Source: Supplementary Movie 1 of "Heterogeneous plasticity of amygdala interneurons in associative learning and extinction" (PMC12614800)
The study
The authors image calcium in inhibitory interneurons of the basolateral amygdala of freely moving mice, through an implanted GRIN lens with a head-mounted miniature microscope, over a 4-day auditory fear conditioning and extinction paradigm.

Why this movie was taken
It is an example of the raw imaging on the conditioning day, joining the first and the last (fifth) pairing of a tone (CS+, 30 s of pips) with a foot shock (US, 2 s, right after the tone). The mouse is probably GAD2-Cre, with GCaMP6f in interneurons generally; the caption does not give the genotype. One greyscale field is shown; brighter means higher calcium. Black outlines most likely mark the selected cells. The image appears filtered and normalised. Acquired at 20 Hz, played at 2x speed; full field about 650 x 650 µm; no clock or scale bar in the frames seen. Where tone, shock and the switch between pairings fall is not known from those frames.

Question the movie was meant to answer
What does the activity of individual interneurons look like during tone and shock, in the first and the last pairing?

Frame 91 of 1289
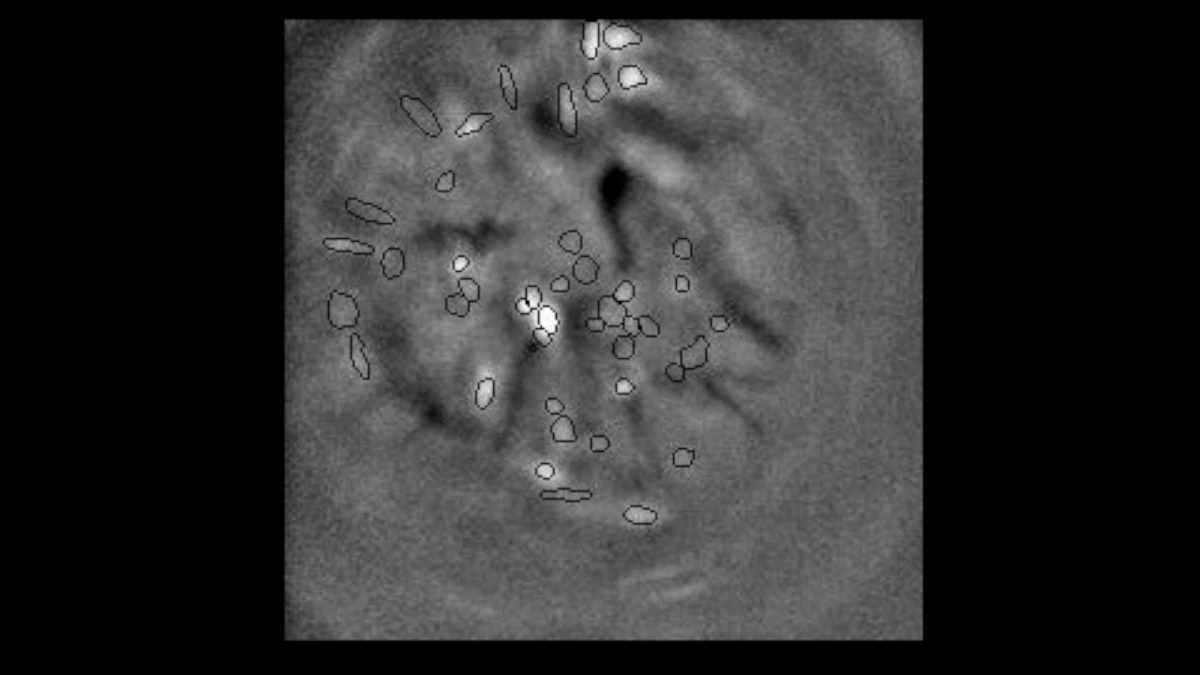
These are inhibitory interneurons of the basolateral amygdala, the GABA-releasing minority that controls when the excitatory projection neurons fire and change their synapses. From other work, parvalbumin cells mainly inhibit around projection-neuron somata, somatostatin cells inhibit dendrites, and VIP cells largely inhibit other interneurons, so shock-driven VIP firing can release projection neurons for learning (PMC10076544). A general GAD2 label, if used here, would mix these types without telling them apart. Tone input arrives from auditory thalamus and cortex, and aversive input arrives with the shock. The experiment asks which cells each signal recruits, and whether this differs by the fifth pairing. Spiking opens calcium channels and GCaMP6f brightens, with a decay of hundreds of milliseconds, so each frame shows recent firing.

The title names the first pairing and no stimulus symbol is shown, so this is ongoing activity before the tone. It is sparse and uneven. Of about forty outlined cells, a tight central group holds the strongest calcium signal, a few scattered cells and some at the field's edge are moderately active, and most sit near background. The brightest central cell already reaches the top of the display range, so a further rise in its calcium could not be seen. Blood vessels cross the tissue as dark branching bands because blood absorbs the light. The stretched outlines near the edge probably reflect lens distortion, not spindle-shaped somata.

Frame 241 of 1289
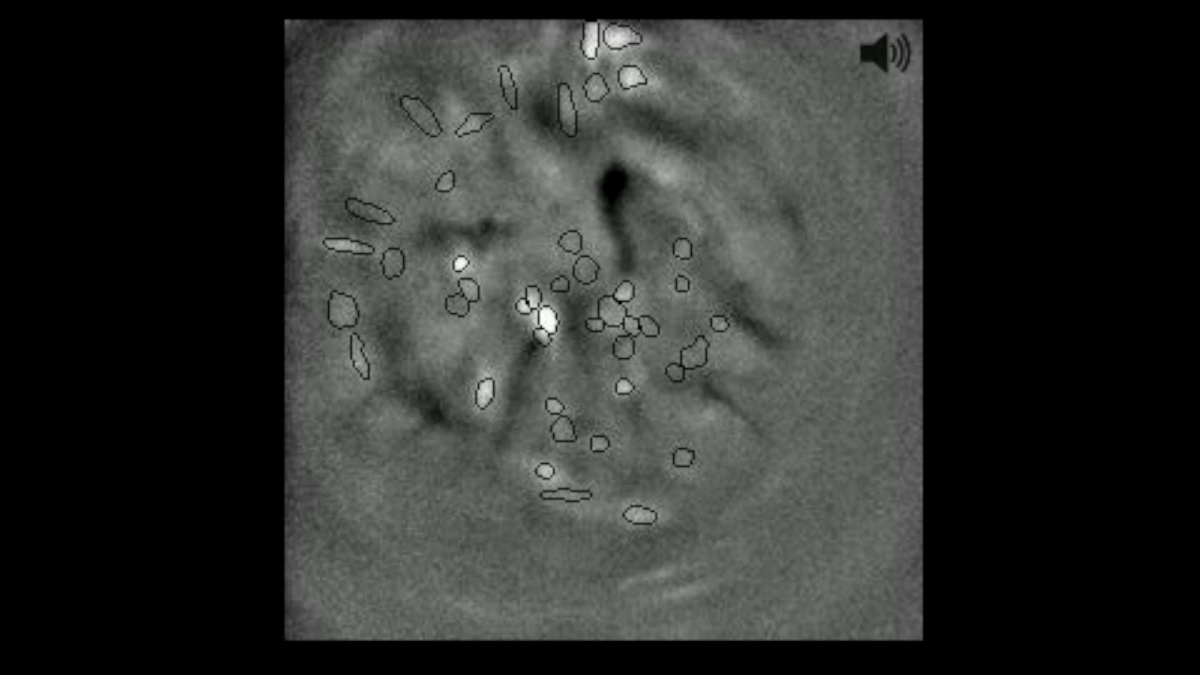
The tone is now playing and has run for about 9 s, as the speaker symbol shows, but it has not visibly recruited the interneuron population. The symbol was absent at frame 91, so that earlier pattern was pre-tone activity, not a tone response.

The strongest cells of the central group stay high and most quiet cells stay near background. A few change on their own: one cell near the field's edge loses most of its calcium signal gradually after tone onset, and another near the opposite edge fades more modestly. Because the first fades over far longer than GCaMP6f's decay, its firing probably wound down progressively, perhaps through inhibition from other interneurons or a shift in the animal's behaviour. Background drift could contribute.

In this first pairing the tone does not yet predict shock, so weak recruitment is plausible. Brief responses to individual pips could still fall between the sampled moments.

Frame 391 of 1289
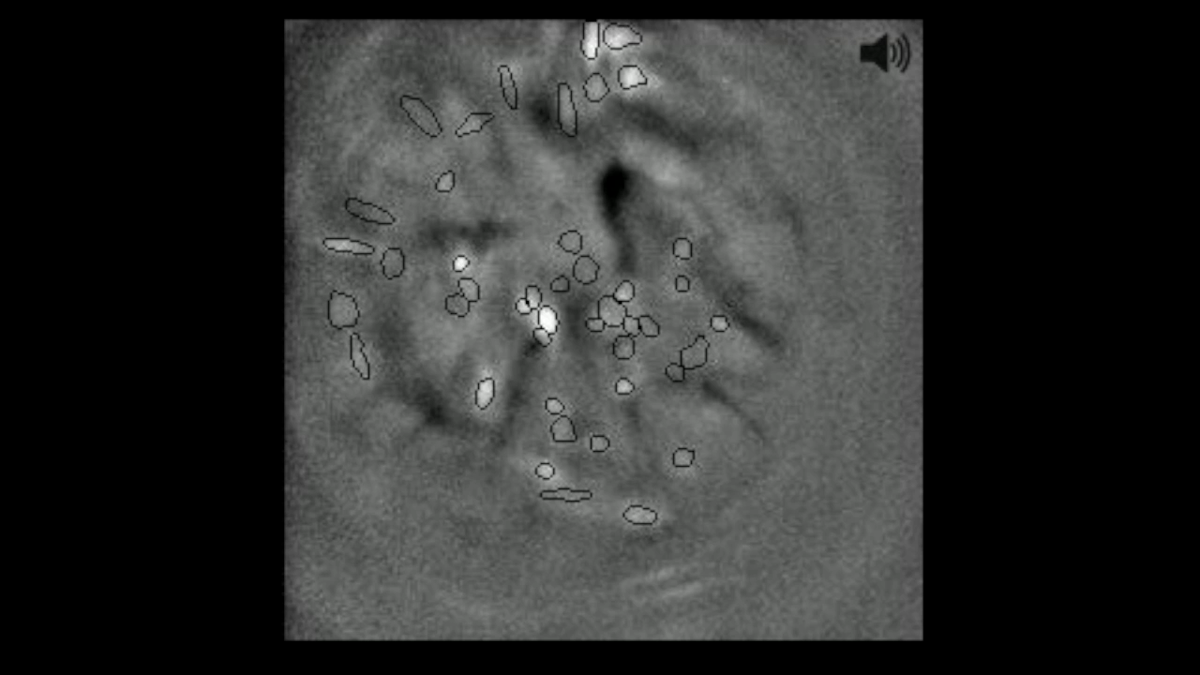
The tone continues, and about 14 s into it several interneurons fire together in a brief, small event while most of the population stays near background. The clearest is a small cell in the cluster beside the brightest central group: its GCaMP6f signal rises within about a second, stays high for about a second and fades over the next three. A rise and fall like this fits a burst of spikes followed by calcium clearance and indicator decay. Its larger neighbour brightens mainly on the shared side, so it may be co-active or simply catching scattered light. Within the same half second at least three other separate cells flash more weakly, one of them well away toward the field's far edge. Another cell nearer the large vessel had been rising slowly and jumps at that moment, and a small cell beyond the transverse vessel bursts about 2 s later.

Such near-synchrony suggests a shared input, which could be a pip, a movement or internal network activity; a single tone cannot separate them. It involves only a handful of cells, so it is not broad recruitment.

The brightest central cell hardly changes, but it sits at the top of the display range, so its steadiness may hide changes, and its signal may reflect high GCaMP expression or resting calcium as much as sustained firing.

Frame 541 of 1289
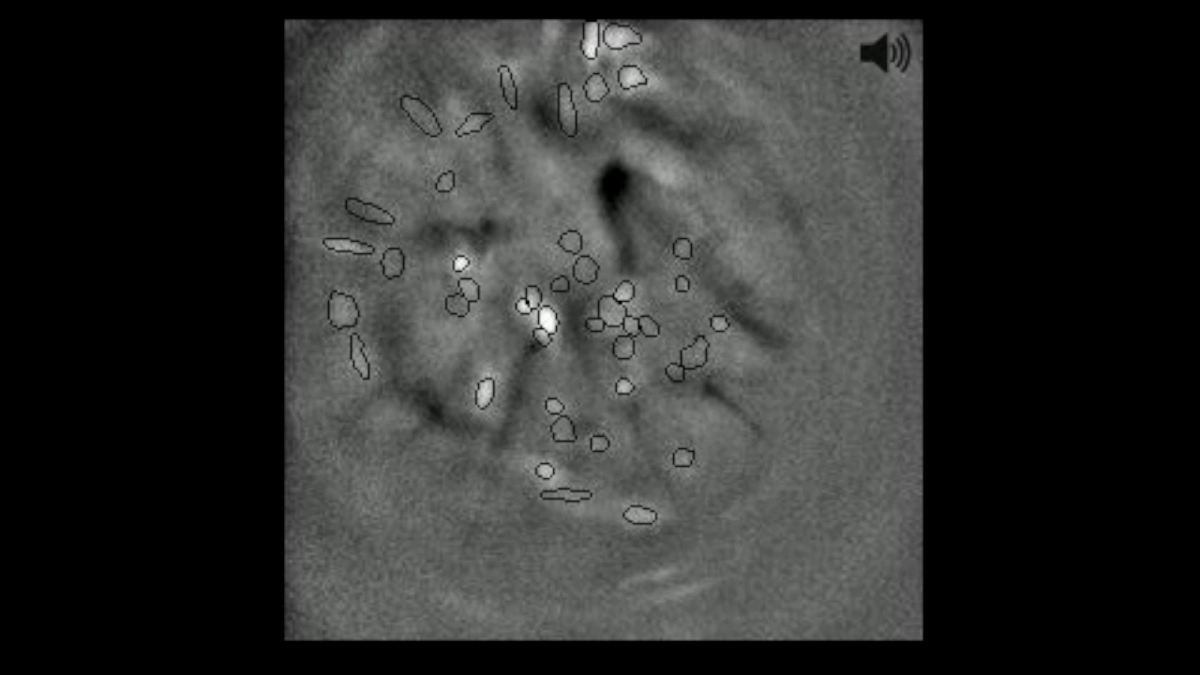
The interneuron population stays in nearly the same state as the tone continues, with no broad recruitment and no visible build-up of calcium across cells. The strong central cells hold their signal and most outlined cells remain near background. About 21 s into the tone, two cells do fire a clear burst together: a small cell in the neighbouring cluster, on its vessel-facing side, and another small cell beyond the strong central cell, away from the large vessel. Both rise within about half a second and settle over the next few seconds.

The two are well separated, so their coincidence again points to a shared input to a few cells, whether from pips, movement or local activity. Otherwise the steadiness suggests that continued tone input is not summing into a sustained network response here. Tone-evoked excitation may be weak, confined to a few cells, or offset by mutual inhibition among interneurons. There is also no sign of a shared ramp that might accompany shock anticipation, as would be plausible before the association is learned. With the speaker symbol still on, the shock presumably has not arrived, so this stretch serves as a useful baseline for judging its effect.

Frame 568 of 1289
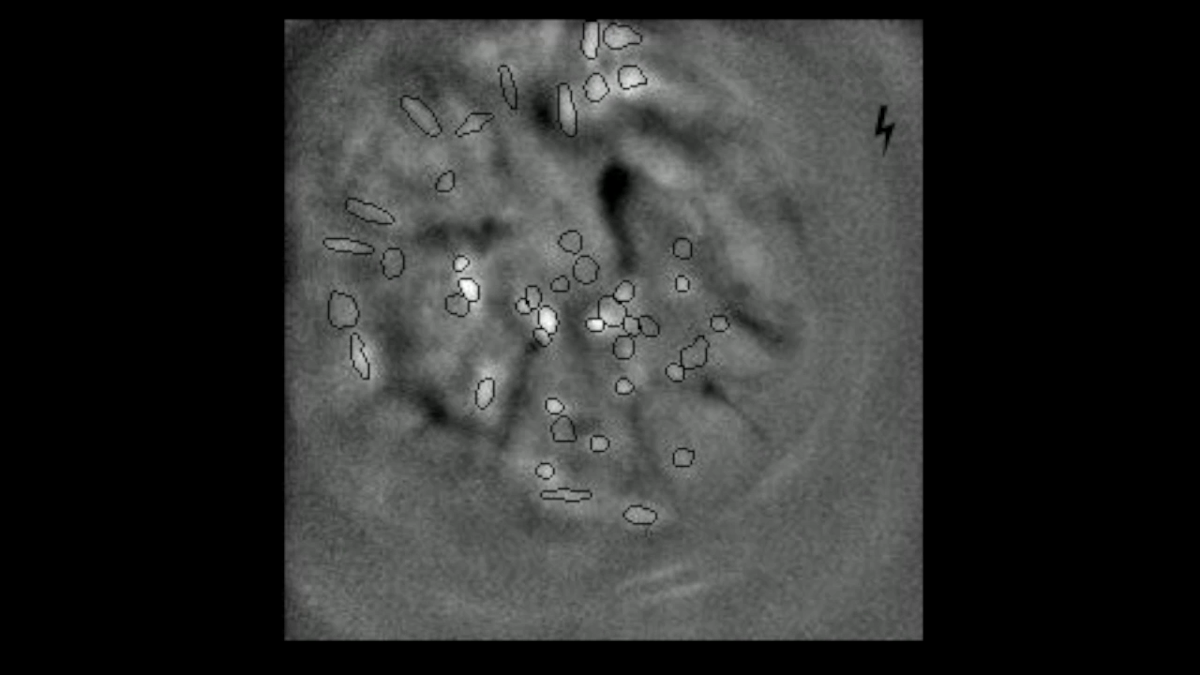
The foot shock has begun, and it recruits many more interneurons almost together than the brief events during the tone did. They look unchanged when the shock symbol appears, then begin to brighten 0.2 to 0.6 s later. The strongest responses so far come from a previously quiet cell beside the bright cell near the transverse vessel and from the small central-cluster cell that burst during the tone. Others rise more weakly, including an elongated cell and its neighbour near the large vessel and cells near both field edges.

The near-synchrony suggests shared aversive input, perhaps supplemented by local projection-neuron excitation or neuromodulators. Many cells barely change, so recruitment is selective, but their type cannot be read here.

A few cells dim instead, including the bright cell beside that strong responder, the strong central cell and a small member of its group. Newly active interneurons may be inhibiting them, as in disinhibitory circuits. The tissue slides sideways by less than about 1 µm here, too little to explain the dimming, but a change in focus could contribute, since background and vessel contrast also change.

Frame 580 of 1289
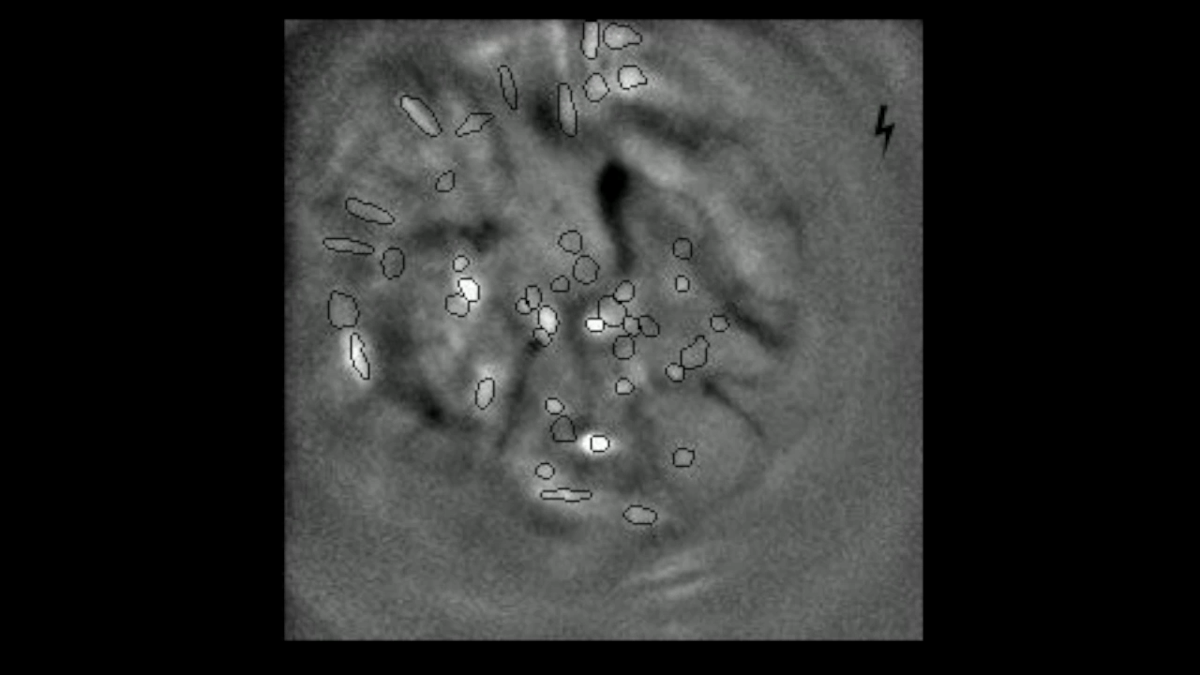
The shock is still on and keeps adding interneurons, so the response is staggered as well as selective. A small cell on the far side of the central cluster from the large vessel brightens abruptly and is soon among the strongest. It trails the first responders by only about 0.2 s, though, so I will call it the late abrupt responder without taking it for a separate wave. The truly slower cells are at the field's edge: one elongated cell climbs gradually, and a flattened cell and another elongated edge cell reach half of their rise more than a second after shock onset. The early responder beside the transverse vessel stays high and the small central-cluster cell climbs further, so their firing probably continues.

This qualifies my "almost together": shared aversive input may start the response, while slower routes, such as projection-neuron feedback, neuromodulators or escape movement, may recruit the later edge cells.

Meanwhile, the small cell next to the early responder keeps fading, as does the strong central cell. That fits mutual inhibition or waning drive, although slight focus shifts could add to the dimming.

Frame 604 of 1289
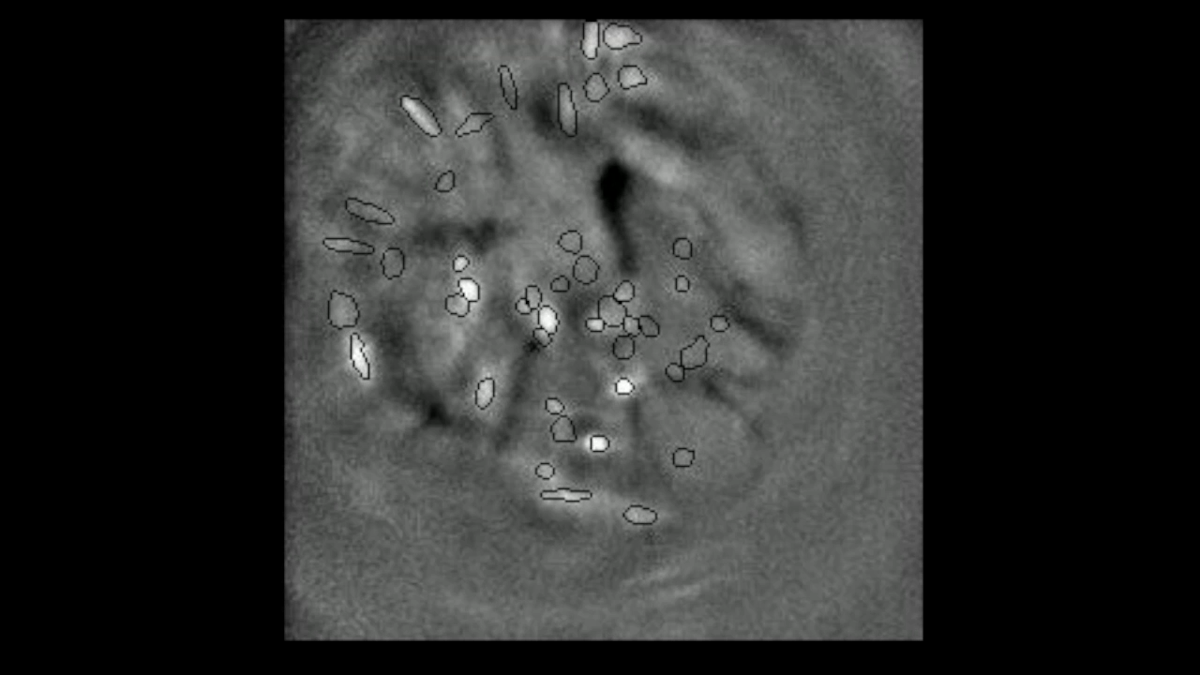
The shock has just ended, and the interneuron response is breaking up into separate time courses rather than switching off together. A small cell between the central cluster and the late abrupt responder, only modestly active during the shock, starts to brighten in the shock's last fraction of a second and climbs within about a second to become one of the strongest. Because it starts just before offset, it is unlikely to be responding purely to shock termination; delayed network or neuromodulatory input, or the animal's movement, fits better.

The small central-cluster cell holds its calcium briefly, then loses much of it, consistent with its firing stopping and GCaMP6f decaying. The late abrupt responder also weakens, though it stays bright. The elongated edge cell keeps climbing until about a second after the shock, so it is still firing. The early responder beside the transverse vessel also remains high, but it sits close to the top of the display range, which could hide the start of its decay.

The strong central cell that had been dimming recovers part of its loss, which would fit release from transient inhibition, although refocusing after movement could contribute.

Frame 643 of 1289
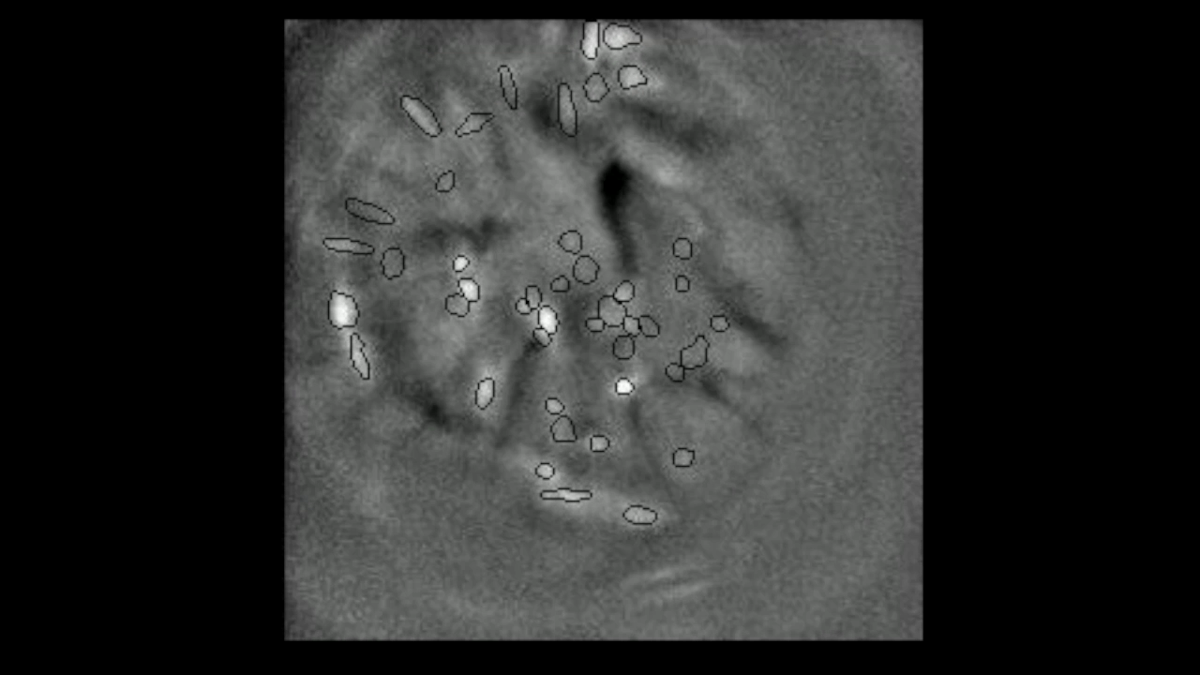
The shock-recruited interneurons are now dropping out one by one while a new cell joins, so the population is moving into a post-shock pattern instead of simply returning to baseline. The late abrupt responder loses most of its calcium early in the interval, and the small central-cluster cell falls to near background, as expected when firing stops and GCaMP6f decays. The elongated edge cell fades more slowly, and the early responder beside the transverse vessel weakens but stays raised, suggesting that their firing tapers off.

The cell that rose around shock offset remains among the strongest. The rounder neighbour of the elongated edge cell then climbs steadily to high calcium, well after the shock ended. Such a delay argues against direct shock input; recurrent activity, neuromodulators, changed behaviour or release from inhibition are candidates. The two neighbours' opposite changes make a shared focus shift unlikely, but do not show that one inhibits the other.

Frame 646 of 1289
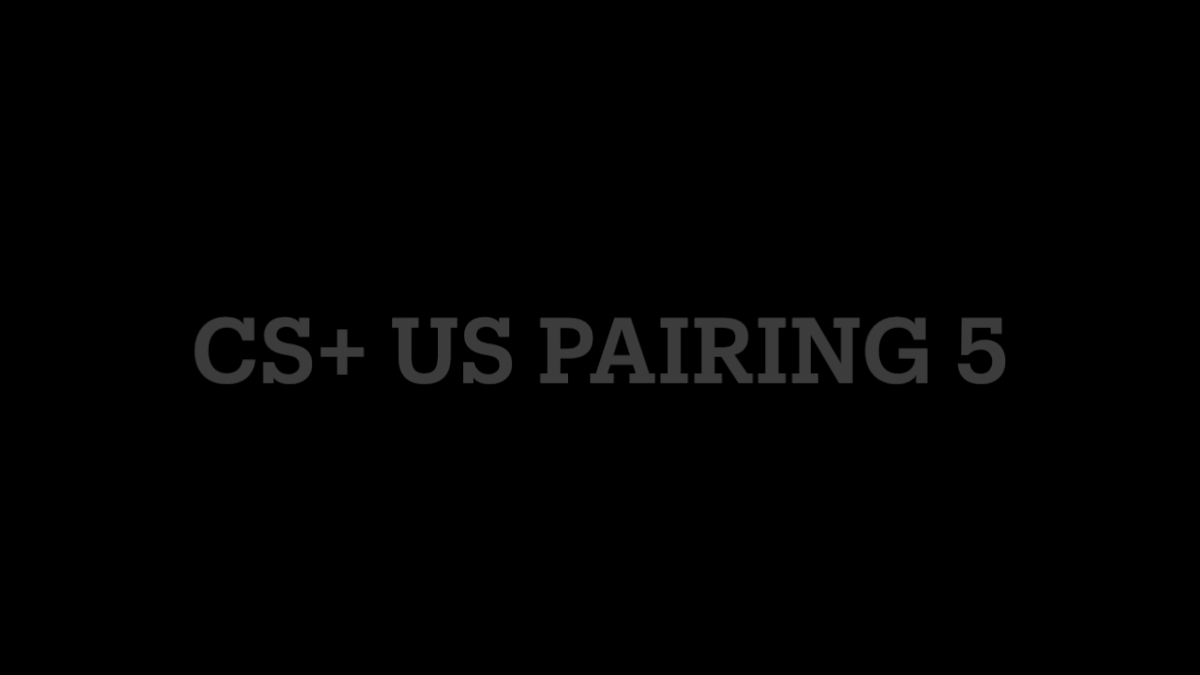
The movie leaves the first pairing here and jumps to the fifth, as the title shows, so no cells are visible and the late activity in the rounder edge cell and the cell that rose around shock offset cannot be followed to its end. Everything described so far therefore belongs to the first pairing, when the tone did not yet predict shock, which supports my reading of its weak recruitment.

In the unseen gap the mouse received pairings two to four. From other work, such pairings strengthen tone inputs onto amygdala neurons and change interneuron responses, and mice begin to freeze to the tone. If that happened here, some interneurons may now respond to the tone, and shock responses may shrink, grow or move to other cells. Arousal, freezing or repeated shock alone could also change activity, and separate normalisation could make absolute brightness hard to compare, so changes within each cell are the safer guide.

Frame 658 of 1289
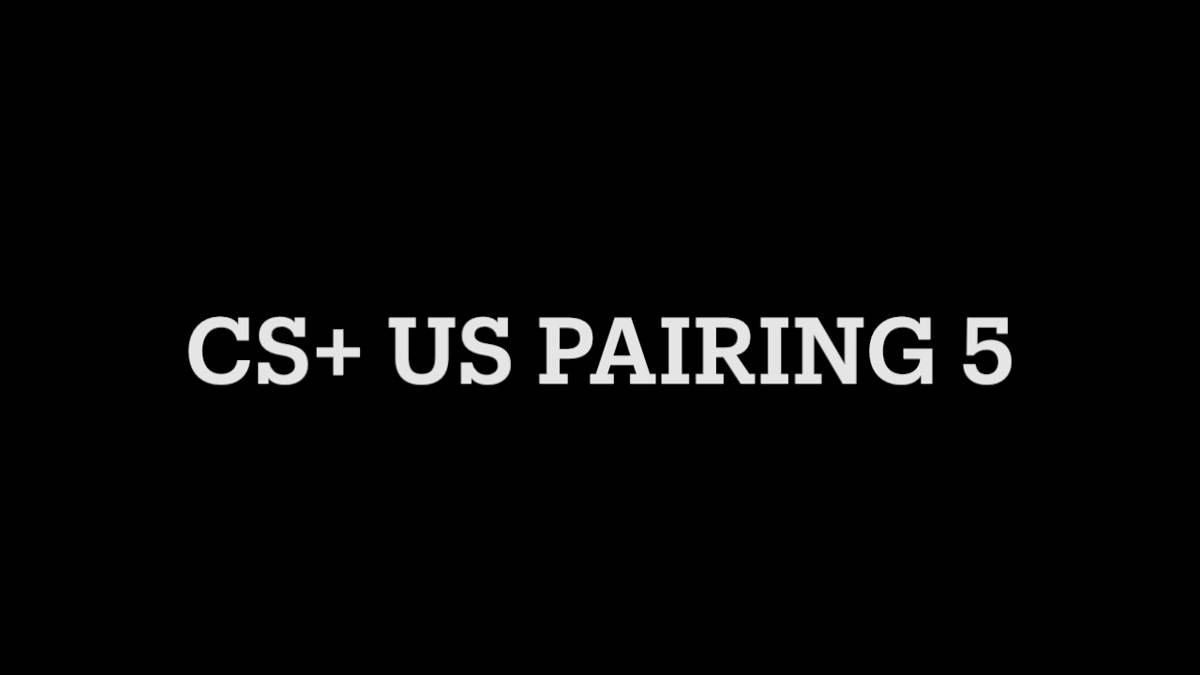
The interneurons remain out of view behind the title for the fifth pairing, so this interval shows nothing new about their activity, and the title's brightening is not a calcium signal.

The cells seen in the first pairing now set specific tests. If the early responder beside the transverse vessel and the late abrupt responder fire to the shock again, aversive input probably reaches a fairly stable set of cells. If other cells take over, recruitment may depend on learning, arousal or behaviour at that moment. The small central-cluster cell, probably active in both tone and shock, is a natural candidate for a changed tone response, because converging inputs could favour plasticity there, though that is a guess. The cell that rose around shock offset can show whether that timing repeats. With one trial at each end, even a clear difference could be trial-to-trial variation and not learning.

